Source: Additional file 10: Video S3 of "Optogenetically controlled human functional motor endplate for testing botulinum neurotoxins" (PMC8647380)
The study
The authors grow motor neurons derived from human induced pluripotent stem cells on top of human immortalized skeletal muscle cells (line AB1167c4), which fuse into myotubes, and use the coculture to test drugs and botulinum neurotoxins.

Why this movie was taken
It belongs to the pharmacological tests of the coculture at day 15. It is a transmitted-light recording with no fluorescent marker, showing myotubes and neurons together. The first part is labelled "Coculture d15 Basal" (before drug); per the caption a later part follows tubocurarine (150 µM in the methods), an acetylcholine receptor antagonist. The text says recordings were made at baseline and 30 min after treatment, at 37 °C, as 1 min films with 300 ms between frames; how these were joined or sped up here is not stated. The last frame is darker, slightly shifted and without the label. A red arrowhead marks one spot in both frames; its meaning is not explained. No scale bar or clock is seen in these frames.

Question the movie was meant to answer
How do the myotubes move before the drug and after it, and does anything differ between the two recordings?

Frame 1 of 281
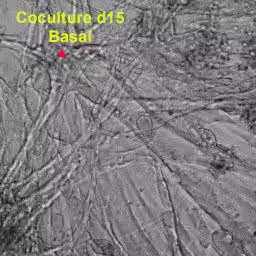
This coculture rebuilds a human nerve–muscle connection at day 15: motor neurons derived from induced pluripotent stem cells lie over myotubes, the multinucleated fibres formed when AB1167c4 myoblasts fuse. At a working neuromuscular junction, a motor neuron's action potential releases acetylcholine, which opens nicotinic receptors on the muscle membrane. The resulting depolarisation spreads along the fibre, calcium leaves the sarcoplasmic reticulum, and actin and myosin shorten the cell. Tubocurarine competes with acetylcholine at those receptors, so it should stop twitches that depend on transmission while sparing any that the myotubes generate themselves. Movement before and after the drug therefore tests whether the neurons are driving the muscle.

The culture is in its basal, undrugged state. Long, roughly parallel-sided elements, probably myotubes, fan out and cross in several directions, several converging near the arrowed region, so one shortening fibre could tug its neighbours passively. The thinner strands running over them are probably neurites or bundles of them, and the granular clumps may be neuronal cell bodies, perhaps with some dying cells. Without markers, these identities rest on shape alone, and synapses cannot be seen. A single frame cannot show whether any fibre is contracting; the coming frames must show that.

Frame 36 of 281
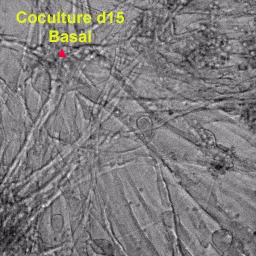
The myotubes are already contracting before any drug. Three clear twitches fall in this stretch, at frame 2, frames 9–10 and frame 28, with a faint one at frame 35. In each, the narrow crossing bundle and the long fibres beyond it are pulled toward the arrowed junction, while the thick oblique fibre on the other side shifts slightly the opposite way. Everything then recoils within a frame or two. The fibres near the junction move by about 0.5% of the field width, and by nearly twice that in the first twitch. Because the direction differs from place to place and the broad fan of fibres hardly moves, the cells are pulling on one another rather than the whole field shifting.

The recoil fits a twitch, in which the sarcoplasmic reticulum quickly pumps calcium back and stretched neighbours and adhesions restore the fibre's length. If frames are still 300 ms apart, the single-frame twitches last less than about 0.6 s. The layer returns to the same place each time, so it is firmly anchored.

There is now basal activity for tubocurarine to block. Motor neuron input is the likely trigger, but the movement alone does not exclude excitation arising in the myotubes themselves.

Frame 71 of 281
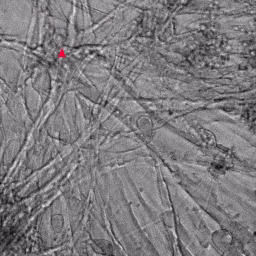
The myotubes twitch twice more and then rest. Around frame 44 (frames 43–45) the crossing bundle and the fibres beyond it are again pulled toward the arrowed junction and let go, and a weaker pull follows at frame 49. Both repeat the pattern of the twitches at frames 9–10 and 28. The same fibre or group of fibres is therefore probably shortening each time and dragging its neighbours with it. Apart from a trace of movement near frame 61, the layer is then quiet to the end of the stretch. The contractions are irregular, as might be expected if neurons fire spontaneously rather than to a fixed pacemaker.

With the label gone, more long fibres can be seen reaching the arrowed junction from its far side. This strengthens the earlier view that several fibres converge there, so that one contracting myotube can pull on others. It does not show that the junction holds synapses.

The same cells continue without a jump in position or brightness, so this is probably still the basal recording, and the quiet spell is a pause between twitches rather than block by tubocurarine.

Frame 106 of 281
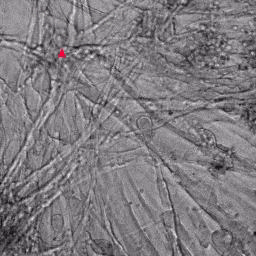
After the pause the myotubes start twitching again, with clear contractions at frames 86, 89, 91 and 104 and a faint one at frame 95. The narrow crossing bundle becomes harder to follow because it really is displaced: at frames 89, 91 and 104 it slides toward the arrowed junction, and the fibres beyond it move too, before all recoil by the next frame.

The twitch at frame 86 is different. The junction itself, the thick oblique fibre and the fibres beside it are tugged the other way, toward the dense clump at the far end of that fibre, and the crossing bundle does not slide toward the junction. A second fibre or group of fibres is therefore probably contracting independently of the first. The unusually large twitch at frame 2 resembles both patterns added together, as if both groups had fired at once.

The pulls reach well beyond a single fibre, so the network passes force through shared attachments. Separate activation would suit two groups driven by different neurons or at different times, but two myotubes firing on their own could look the same; the tubocurarine comparison must decide.

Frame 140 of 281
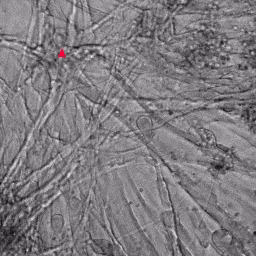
The myotubes keep twitching to the end of this stretch, clearly at frames 110, 112, 119, 123 and 135 and faintly at 125 and 139. Each time the narrow crossing bundle and the fibres beyond it are pulled toward the arrowed junction and recoil by the next frame, repeating the commoner of the two earlier patterns. The bundle's repeated loss of definition comes from these movements. The broad fan of fibres and the rounded cells away from the junction stay nearly still.

Some twitches come as close pairs two frames apart (110 and 112, 123 and 125, like 89 and 91 before them), which could reflect short bursts of neuronal firing. They also vary in size. Fewer fibres may have been recruited, but because each lasts about one frame, the camera may simply have caught some before or after their peak.

Between twitches the layer returns to the same resting position, so there is no fatigue-like slackening or lasting shortening. With no jump in the scene, this is probably still the basal recording, and it gives tubocurarine repeated activity to suppress.

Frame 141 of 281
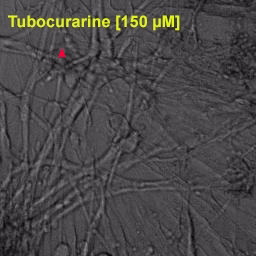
The culture is now under 150 µM tubocurarine, which should occupy the acetylcholine-binding sites on the myotubes' nicotinic receptors. Any acetylcholine the neurons release would then depolarise the muscle too little to fire it, while neuronal firing and the contractile machinery should be largely spared. The label confirms that the preceding frames were basal. According to the text, the drugged film was taken about 30 min after treatment, so this jump is a cut between recordings, not a contraction.

The myotubes remain long and extended, with thin strands, probably neurites, still crossing them, so there is no sign of wholesale detachment or collapse. The fibres and rounded cells do not match the basal view by a simple shift. A different field or focus, disturbance during drug addition, or remodelling could explain this, and the arrowhead may not mark the same cells. Block must be judged from movement within this recording, against a basal one in which the fibres around the junction twitched repeatedly.

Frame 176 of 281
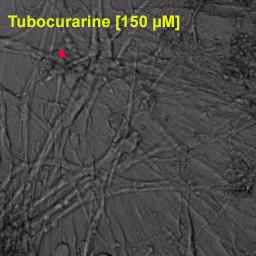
The twitching has stopped under tubocurarine. In this stretch, about as long as those that held two to five clear basal twitches, no frame shows fibres being pulled and released. The oblique fibres below the arrowed junction, the forked strand beside them (probably a neurite) and the rounded cells keep their positions. The only motion is a slow drift shared across the field and much smaller than a twitch, which looks like settling of the preparation or stage.

This fits how tubocurarine works: it occupies the nicotinic receptor without opening the channel, so it should block neuron-driven firing and should neither depolarise the muscle nor cause a contracture. The drug should largely spare twitches that myotubes generate themselves, so their absence suggests that the basal twitches depended on acetylcholine receptors. The cells show no retraction or rounding here, so gross damage is an unlikely reason for the quiet.

A fall in activity during handling or the 30 min wait could also silence the fibres, and the movie has no untreated recording of the same age to exclude it.

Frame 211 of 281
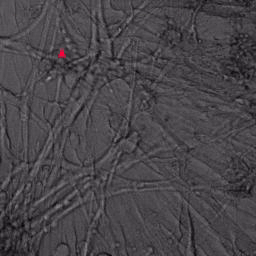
The myotubes remain quiet under tubocurarine, with no twitch in any frame of this stretch. The steep, thin strand running down to the rounded cells, probably a neurite or a slender myotube, varies slightly in sharpness, but its ends and the granular cluster beside it stay in place. A shortening fibre would be expected to pull on those contacts, as the basal twitches did around the junction.

With the label gone, long fibres and a branching strand can be seen reaching the arrowed junction from its far side. They are extended and still attached, so this part of the network also shows no collapse or retraction. The attachments that could carry a pull are therefore still there, although convergence at the arrowed site in both recordings does not show that the same cells are marked.

Sustained receptor occupancy would keep neuron-driven twitches suppressed throughout this stretch. The quiet has now outlasted the longest clear gap between basal twitches, 36 frames, so a chance pause is becoming an unlikely explanation. Neurons that had fallen silent would still look the same.

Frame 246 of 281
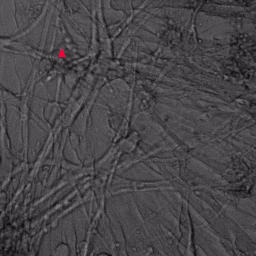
The myotubes still show no contraction under tubocurarine. The rounded cell where several strands meet keeps its outline, and the slender strand entering it, the fibres crossing below it and the parallel bundle beside them hold their positions and junctions in every frame. Because these strands meet at shared points, a shortening fibre should have shifted the meeting point, and twitches as small as the fainter basal ones would have shown.

Tubocurarine competes reversibly with acetylcholine, so while it stays in the medium block should persist as long as the dose is high enough. In another human-muscle coculture, with rat spinal cord neurons, 8 µM stopped contractions but slow twitching had returned by 30 min, before washout [PMC7599749]. No such return is seen here; the much higher dose is a probable reason, though the cultures also differ. The rounded cell, possibly a neuronal cell body, shows no blebbing or shrinkage, which again argues against acute damage.

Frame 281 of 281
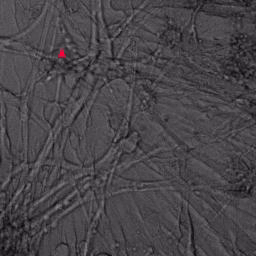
The myotubes end the tubocurarine recording at resting length, without a single visible twitch. The thin fibres stretched between the granular clusters, probably neuronal cell bodies, vary only in sharpness: their ends, the clusters and the oblique fibre below them stay put. Fibres anchored among neighbours like this should tug on them if they shortened, so neither a twitch, a sustained contraction nor a slow drift in tension is evident.

Across the movie, the muscle goes from about 14 clear twitches in 140 basal frames to none in 141 frames with the drug. Competitive block of nicotinic receptors explains this directly: the neurons' acetylcholine no longer brings the fibres to threshold, and little activity is left that the muscle makes for itself. Loss of activity from handling or time remains possible in this one field, because the network changed between the recordings and there is no vehicle-treated film. Washing out the drug and seeing the twitches return, or stimulating the muscle directly to show it can still contract, would settle it.

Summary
In this coculture, motor neurons should drive myotubes by releasing acetylcholine onto nicotinic receptors. The resulting depolarisation releases calcium from the sarcoplasmic reticulum, and actin and myosin shorten the fibre. Tubocurarine competes for the same receptors, so it should stop neuron-driven twitches while largely sparing those the muscle generates itself.

In the basal recording (frames 1–140), long fibres, probably myotubes, converged near the arrowhead and twitched repeatedly: about 14 clear contractions (frames 2, 9–10, 28, 43–45, 49, 86, 89, 91, 104, 110, 112, 119, 123 and 135) and a few faint ones. Most pulled the crossing bundle and the fibres beyond it toward the arrowed junction by about 0.5% of the field width, then recoiled within a frame or two. Frame 86 showed a different pull, on the junction and the thick oblique fibre. At frame 141 the movie cuts to the tubocurarine recording, described as 30 min after treatment. Through frame 281 the fibres stayed extended and attached, with no twitch and no gross retraction. At 300 ms per frame, each part would cover about 42 s, if every original frame was kept in real time; the basal rate would then be about one twitch every 3 s. Cell identities rest on shape alone.

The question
The two recordings differ clearly. Before the drug the myotubes twitched briefly, irregularly and repeatedly; under tubocurarine they did not twitch at all, although even the fainter basal twitches would have been visible there. The differences in fibre layout and brightness at the cut are not motion.

The loss of twitching is what block of nicotinic receptors predicts, and it suggests that the basal twitches were driven by acetylcholine, most likely from the motor neurons. Companion recordings from the same study agree: coculture twitches also stop under tetrodotoxin, calcium oscillations in the myotubes are lost under tubocurarine, and the authors report that myotubes without neurons do not contract. In another human-muscle coculture, tubocurarine also stopped contractions, reversibly [PMC7599749]. This is one field without a vehicle-treated or washout recording, so loss of activity from handling or time is less likely but not excluded.

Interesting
1. Two groups of fibres may twitch independently. Most twitches share one pattern of pull, frame 86 shows another, and the large twitch at frame 2 resembles the two added together. They could be separate myotubes under different motor neurons, or one network recruited differently. My confidence is moderate for two patterns and low for separate innervation. Calcium imaging of the muscle while single neurons are stimulated would test this.

2. Twitches are irregular and sometimes paired two frames apart (89 and 91, 110 and 112, 123 and 125), with a clear gap between frames 49 and 86. Bursts of neuronal firing could do this, but sampling at about one frame per twitch blurs the timing. My confidence is moderate for irregularity and low for bursts. Faster imaging with recording from the neurons would tell.

3. The fibre network differs between recordings: they share a dense convergence and granular clumps, but the fibres between them do not align by one shift. The network may have been disturbed or remodelled during treatment, or the field or focus may differ. My confidence is high for the mismatch and low for remodelling. Imaging a marked field continuously with vehicle or drug would test this.

